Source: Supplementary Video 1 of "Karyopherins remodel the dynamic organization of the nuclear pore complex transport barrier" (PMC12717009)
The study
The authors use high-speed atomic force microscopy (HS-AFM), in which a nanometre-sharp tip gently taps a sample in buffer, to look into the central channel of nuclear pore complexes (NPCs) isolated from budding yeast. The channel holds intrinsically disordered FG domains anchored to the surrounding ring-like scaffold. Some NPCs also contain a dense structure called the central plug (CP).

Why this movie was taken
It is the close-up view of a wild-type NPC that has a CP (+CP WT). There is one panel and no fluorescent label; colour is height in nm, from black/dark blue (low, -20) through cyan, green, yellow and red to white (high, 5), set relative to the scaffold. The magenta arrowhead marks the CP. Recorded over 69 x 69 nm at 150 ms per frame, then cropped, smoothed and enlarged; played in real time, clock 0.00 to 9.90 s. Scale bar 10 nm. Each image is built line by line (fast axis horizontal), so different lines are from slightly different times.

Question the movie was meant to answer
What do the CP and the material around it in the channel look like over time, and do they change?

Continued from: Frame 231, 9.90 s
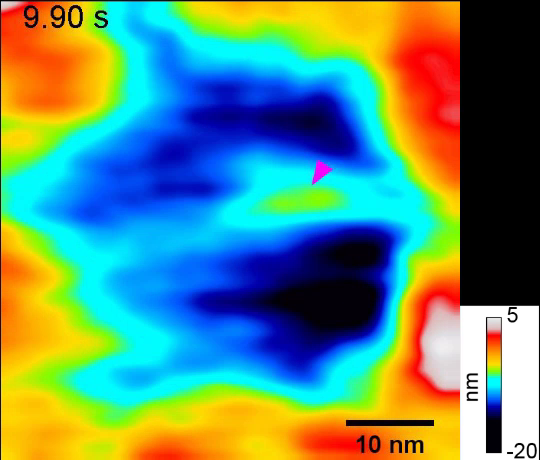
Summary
The yeast NPC scaffold encloses a channel into which anchored, disordered FG nucleoporins extend. Other work shows that these chains hinder large inert molecules, while transport receptors cross by binding FG repeats briefly, each contact probably lasting microseconds [PMC10212546]. Here the central plug sits in this network as a mobile, deformable body. Up to 8.70 s its crest kept within a few nanometres of one site about 10 nm off-centre, apart from a swing or stretch toward the far wall at 4.50 s that reversed by 4.65 s. There it split and regathered (3.60–3.75 s), sank by about 2 nm and recovered within one scan (5.25–5.40 s), and reached its greatest undisturbed height at 7.80 s. From 8.85 s it left this site, spread into ridges at 9.00 s, and appeared alternately near opposite walls. It ended beside the usual wall, about 5 nm from its old site, which stayed open, and 1–2 nm lower than at the start. Around it, low bridges and pockets formed and vanished within one or a few scans, probably as FG chains, perhaps with receptors, remade weak contacts.

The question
The movie answers partly. Both the plug and its surroundings change, often within 150 ms. The plug is compact in many scans (0.00, 3.75, 6.00 s), lobed in others (2.10, 2.55, 7.35 s), and displaced at 4.50 and 8.85 s. Surrounding bridges and pockets rearrange in nearly every scan, for example 3.75–3.90 and 4.05–4.20 s. In the companion movie of a wild-type pore without a plug, low ridges and pockets also change but no compact crest appears, so the surroundings do not need the plug to move. Plug continuity through 9.00–9.60 s is uncertain. Limits: the clearest scan-line streaks (1.35, 6.15, 8.10 s) lie on or within a few nanometres of the plug's lines, so the tip may disturb it; and each scan has nearly the same average height, so rim and channel heights are not independent. Height cannot show whether the plug is cargo, receptors, condensed FG domains or a mixture, and one NPC cannot show how typical this is.

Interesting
First, the plug's usual site faces a recess in the nearest wall, between two raised rim regions (0.00, 3.60, 6.00 s). This could mark a local anchoring point, perhaps a gap between spokes or one FG nucleoporin's base. Confidence is moderate for the site, low for the cause. Mapping plug positions onto aligned spokes in many NPCs, including FG-deletion mutants, would test it.

Second, the plug's crests split, sink and rejoin, suggesting associated parts held by weak contacts. The plug in the companion ΔFG movie does the same, nearly vanishing and returning, so the FG domains deleted there are not needed for it. Confidence is low to moderate, because motion during a scan can double a crest. Faster imaging, rotated scan axes, and receptor removal or addition would help.

Third, a scaffold change comes before the large late excursions. At 7.20 s the rim beside the usual site rises about 2 nm relative to the rest of the rim and stays raised; when the plug leaves at 8.85 s it rises further, to about 3–4 nm in most later scans. Flexing might loosen the plug, plug material might collect on the rim, or accumulated tapping may have damaged tethers or tilted the complex. Confidence is moderate for the order, low for the cause. Lower-force, longer recordings correlating rim height with plug displacement would distinguish these.

